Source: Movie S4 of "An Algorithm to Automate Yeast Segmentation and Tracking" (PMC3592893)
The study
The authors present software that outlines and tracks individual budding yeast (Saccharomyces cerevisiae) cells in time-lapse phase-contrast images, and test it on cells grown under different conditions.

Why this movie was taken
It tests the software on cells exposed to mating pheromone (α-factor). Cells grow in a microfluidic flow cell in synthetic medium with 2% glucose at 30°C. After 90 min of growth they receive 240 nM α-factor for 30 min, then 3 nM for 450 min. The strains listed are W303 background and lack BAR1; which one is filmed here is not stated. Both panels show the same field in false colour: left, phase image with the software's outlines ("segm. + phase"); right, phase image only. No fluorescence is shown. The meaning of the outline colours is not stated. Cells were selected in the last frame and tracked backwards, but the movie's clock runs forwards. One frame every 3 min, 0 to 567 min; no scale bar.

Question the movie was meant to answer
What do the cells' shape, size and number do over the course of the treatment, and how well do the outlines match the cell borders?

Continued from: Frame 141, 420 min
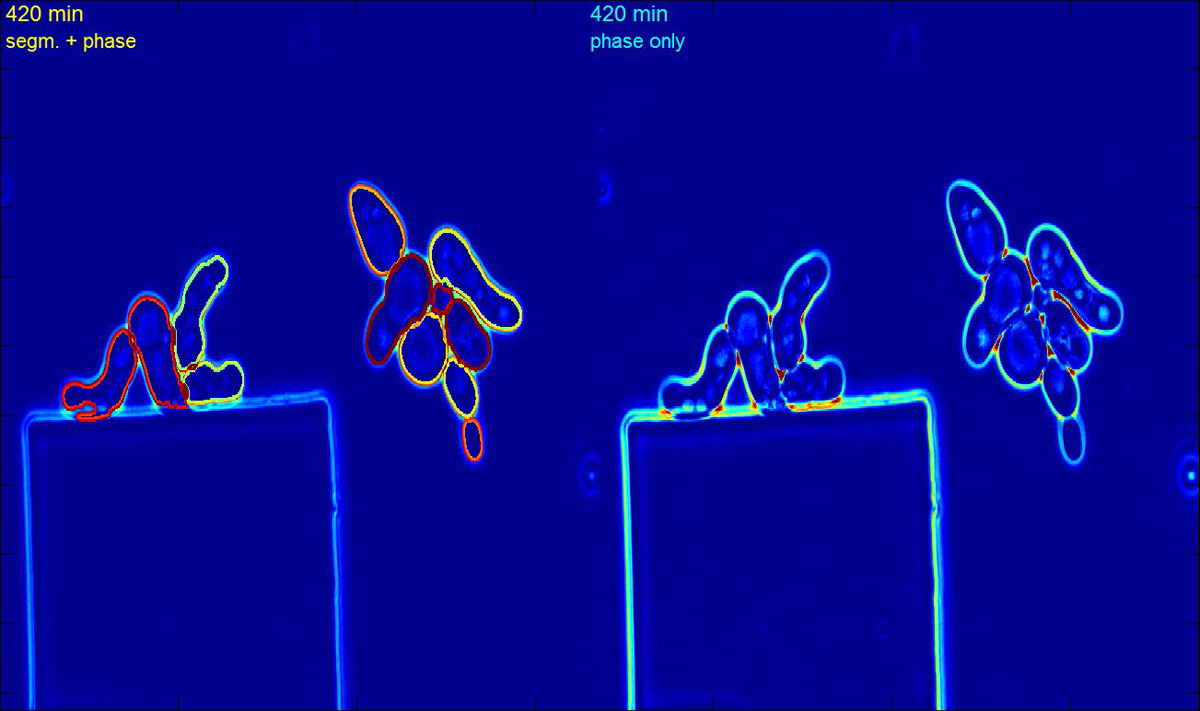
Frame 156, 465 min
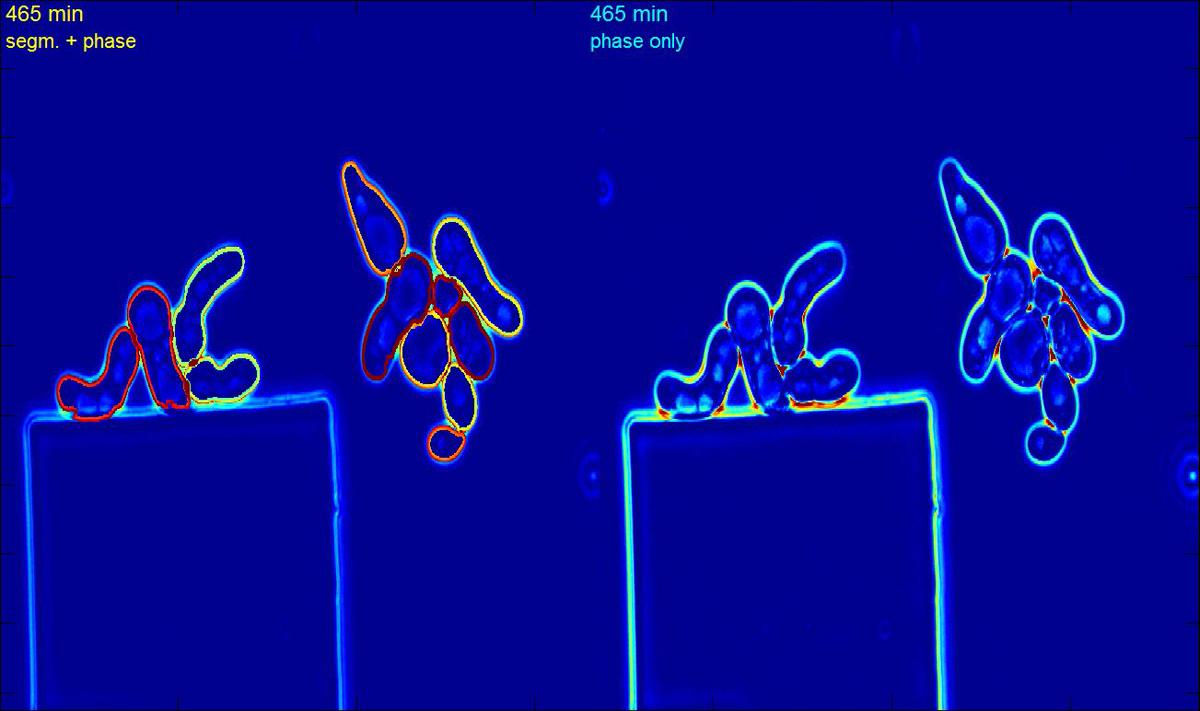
The escaping lineage has probably completed another division, while most neighbours stay arrested and polarized. The bud first seen at 384 min lengthens until about 440 min, then tilts from 444 min and swings to one side of its parent by 465 min, becoming rounder in view. This pivot suggests that cytokinesis has finished and the septum is loosening, roughly an hour after emergence. Its parent, whose size had barely changed while the bud grew, starts enlarging again, as expected once growth returns to the cell body. Neither has a new bud, so another round is not yet established.

The founding daughter's central bud more than doubles in outlined area, while she stays rounded with no tip; the count holds at twelve.

The outlying cell, still broad-ended at 420 min, draws its outer end into a clear shmoo tip by 444 min, probably because Cdc42-directed secretion has focused there. The oval mother's lobe lengthens into a long blunt projection along the founding daughter's flank, the round mother's daughter keeps extending along its curve, and the wall cell's lobe turns away from the wall.

The outlines follow the pivot well; the doubled-back outline at the wall persists until 462 min but is resolved by 465 min.

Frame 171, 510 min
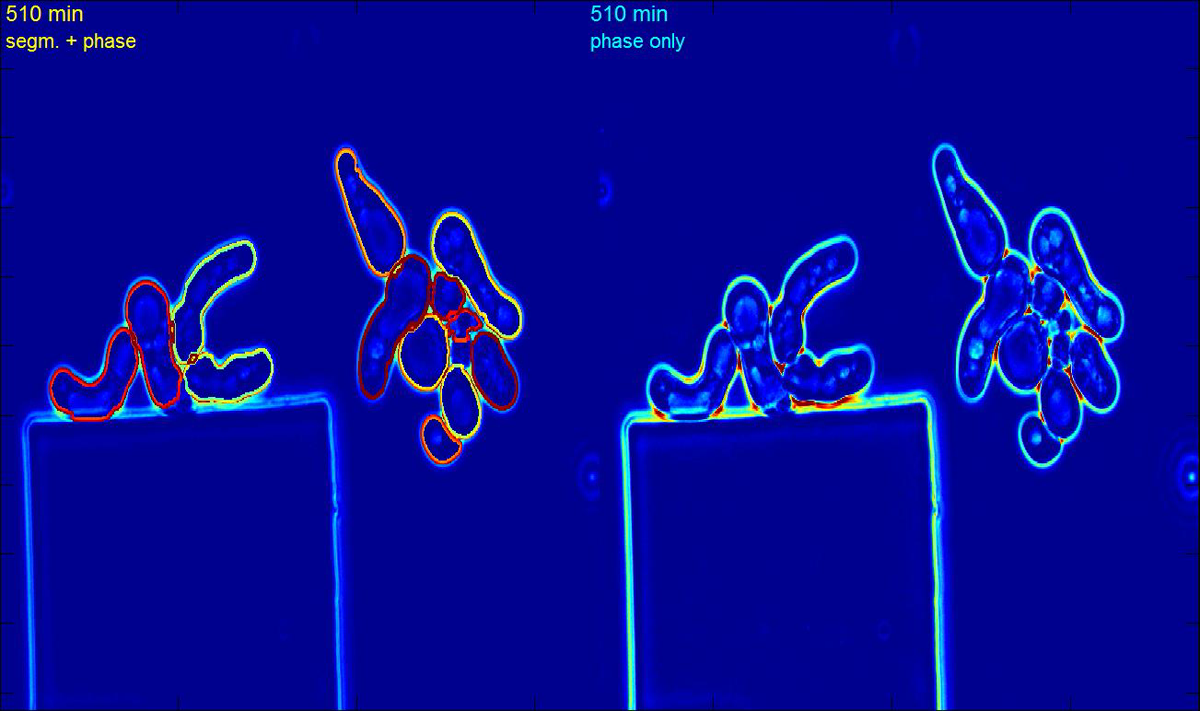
Budding apparently continues in the crowded centre of the oval mother's cluster, while most other cells remain unbudded and polarized. A gap opens beside the central bud by 489 min, a small dark body grows in it from about 492 min, and by 504 min two small bodies fill the space as the cell on their outer side is displaced outward. They are probably new buds, bringing the likely count to fourteen, but their necks are hidden. The founding daughter may have made one, because she touches the gap and her size stays flat, as it did during her earlier buds. The escaping lineage's older cell is less likely, since it gains more than a third in area without a pause. The central bud, now a cell in its own right, could be the other parent.

That older cell and its daughter, which grows from round to oval, show no outward bud. This fits growth in G1, though renewed pheromone arrest cannot be excluded.

The outlying cell's shmoo tip and the oval mother's projection each advance by about an eighth of the cell's length. The wall cell gains about 30% in area as its free end rises, and the round mother's daughter extends modestly. The swelling cell's tip barely advances, so polarized growth now differs between neighbours.

The outlines track these exposed cells well, apart from a notch near the outlying tip and a brief return of the doubled-back wall outline at 480-489 min, but are jagged and unreliable around the new central bodies.

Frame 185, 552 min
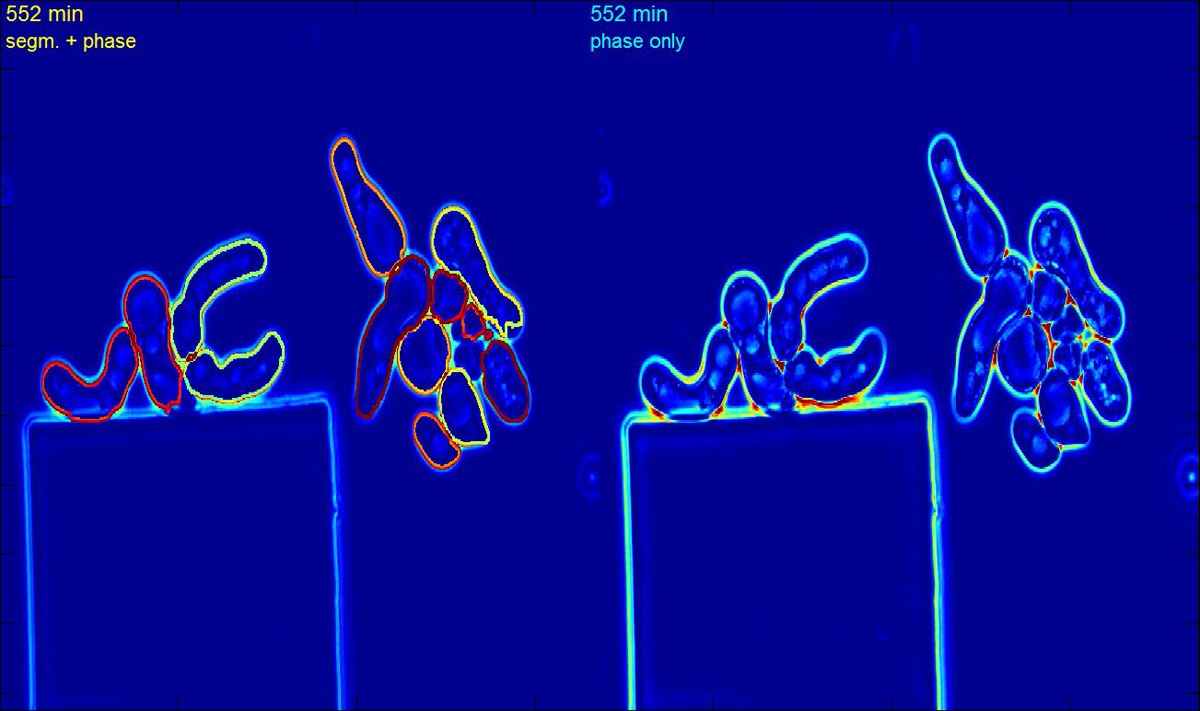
The escaping lineage is probably starting another round of growth toward division, while the projection-bearing cells stay unbudded. Its older cell, broad and smooth at 510 min, pushes out an angular lobe near its outer end by about 546 min. This could be an emerging bud, implying a second passage through Start, but no neck is visible, so renewed pheromone arrest with a young shmoo remains possible. Its daughter enlarges by more than a third without budding.

In the crowded centre, the two small bodies become clearer and larger, and the count stays at a likely fourteen. By 549 min a continuous gap separates both from the founding daughter, so any neck to her has closed or was never there. The cell on their outer side is pushed further outward as they grow. The founding daughter herself stays rounded and enlarges by only about 5%.

The outlying shmoo lengthens, and the oval mother's projection gains about another eighth of the cell's length, now running past the founding daughter. The wall-bound cell curves its tip further from the wall, consistent with sustained Cdc42-directed growth, while the round mother's daughter extends little.

The outlines include the new lobe in its parent, add a false spur to the swelling cell, and miss the lower small body.

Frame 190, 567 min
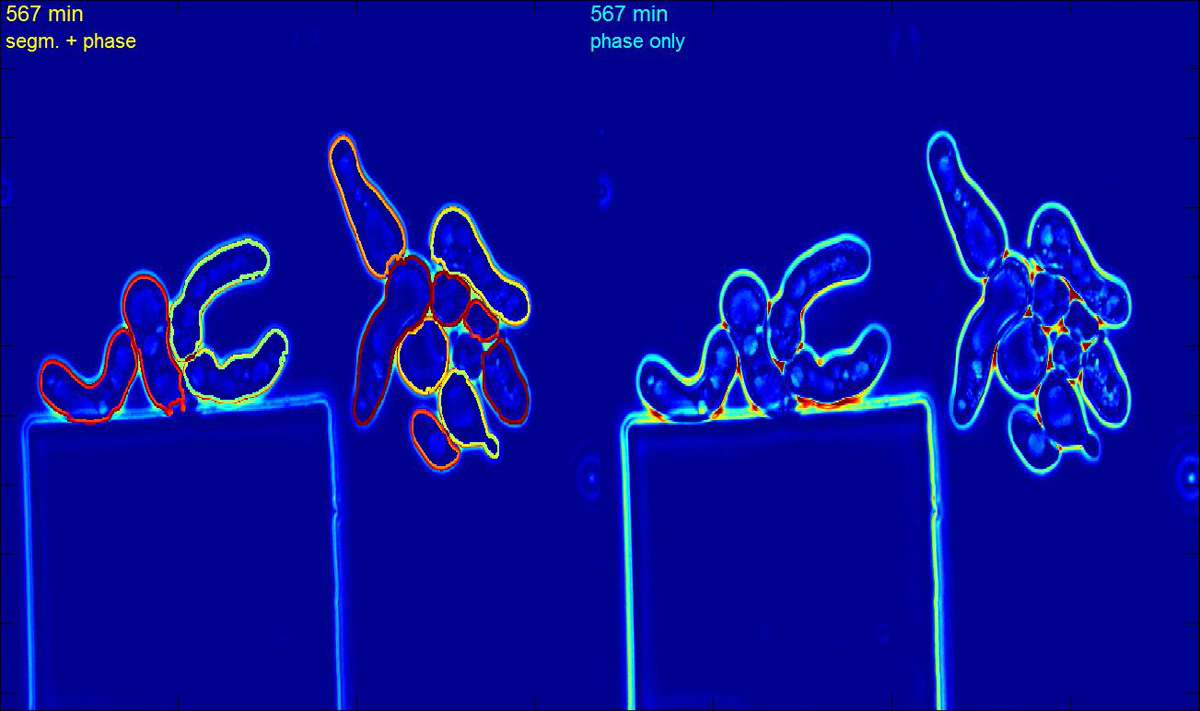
The escaping lineage has most likely passed Start again. The older cell's angular corner sharpens, shows a small nub by 558 min and becomes a rounded knob on a narrow base by 561-567 min, beside its daughter. That shape favours a bud over the young shmoo left open earlier, though it is still small, and it brings the likely count to fifteen. This comes roughly 175 min after the cell's first visible bud, against about 70 min in the untreated round mother. G1 was therefore probably prolonged, as if 3 nM α-factor delays this lineage rather than stopping it. Because a yeast cell normally builds one bud at a time, this cell is now a less likely parent of the recent central bodies.

Two further nubs may be starting in the centre. One small dark spot between the founding daughter and the lower central body enlarges from about 561 min. Another breaks through the halo at the outer end of the upper central body at 564-567 min. Both are too small and too recent to count firmly.

The older cell's daughter remains unbudded, and the established shmoos change little in these 15 min, consistent with continued arrest.

The outlines fold the new bud into its parent and still miss the lower central body, but the swelling cell's false spur is gone from 555 min. The outline at the wall remains jagged.

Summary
Budding yeast use Cdc42 to focus wall growth at one site: a bud after Start, or a mating projection when α-factor acts through Ste2, Fus3 and Far1 to hold them in G1. Before pheromone, both founding mothers bud and probably divide, and a new round of buds brings the count to seven by 81 min. Two more buds emerge at 87-99 min from sites already opening when the 240 nM pulse (90-120 min) begins, so from cells probably past Start. The count then holds at nine until 300 min while cells keep growing, so 3 nM apparently sustains arrest without Bar1. Growth is broad and elongated by about 189-225 min, then narrows into projections from about 273 min. The founding daughter, who never makes a projection, probably buds at 300 min and again at about 387 min. Her first bud itself buds by 384 min and most likely again by 558-567 min. Two further small bodies appear in that cluster's crowded centre by 504 min, while the round mother's family stays at four cells and lengthens.

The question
The movie answers the shape question clearly: rounded budding cells (81 min) become broadly elongated, then in part pointed (297 min), and many end as long, often curved cells (465, 567 min). Size increases while number stalls. From 153 to 567 min the outlined area rises about fivefold in both mothers and eightfold in the outlying cell. The founding daughter doubles by 297 min, then gains only about a fifth once she buds. Without a scale bar these are relative values. Number is partly answered: three main bodies plus two young buds at the start, nine through the arrest, about fifteen at the end with two possible new nubs, and the parents of the last central bodies hidden. Outlines follow exposed borders well, including curved projections. They fail at the chamber wall (about 333-462, 480-489 and 567 min), in the crowded centre, and on the last bud, which is merged with its parent.

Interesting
First, budding at 3 nM is confined to one cluster, centred on a cell without a projection and her first bud. In other work on cells lacking Bar1, budding gives way to shmooing near 1 nM, 93% shmoo at 2 nM, and cells that have shmooed do not bud later (PMC4831791). Budding here may thus be a rare choice made before polarity settles; low Far1 or high Cln activity may be inherited. Escape is fairly certain, its cause is a guess. Far1 and Whi5 reporters followed through the lineage, plus extra *FAR1* copies, would test this.

Second, narrow projections appear only about 150 min into 3 nM, after broad elongation, and none is clear during the strong pulse. The delay to shmooing is known to lengthen as the dose falls (PMC4831791), so polarity may focus slowly near threshold, or the pulse may be too short. The delay is clear, its mechanism uncertain. Imaging Bem1 or Spa2 with a Fus3 activity reporter, with and without the pulse, would separate these.

Third, the round mother's daughter curves steadily without touching the wall, and neighbours bend in other directions. Drifting Cdc42 is plausible, a shared gradient less so; confidence is moderate. Imaging Cdc42-GTP at the tips of isolated cells under reversed flow would test drift, contact and flow.

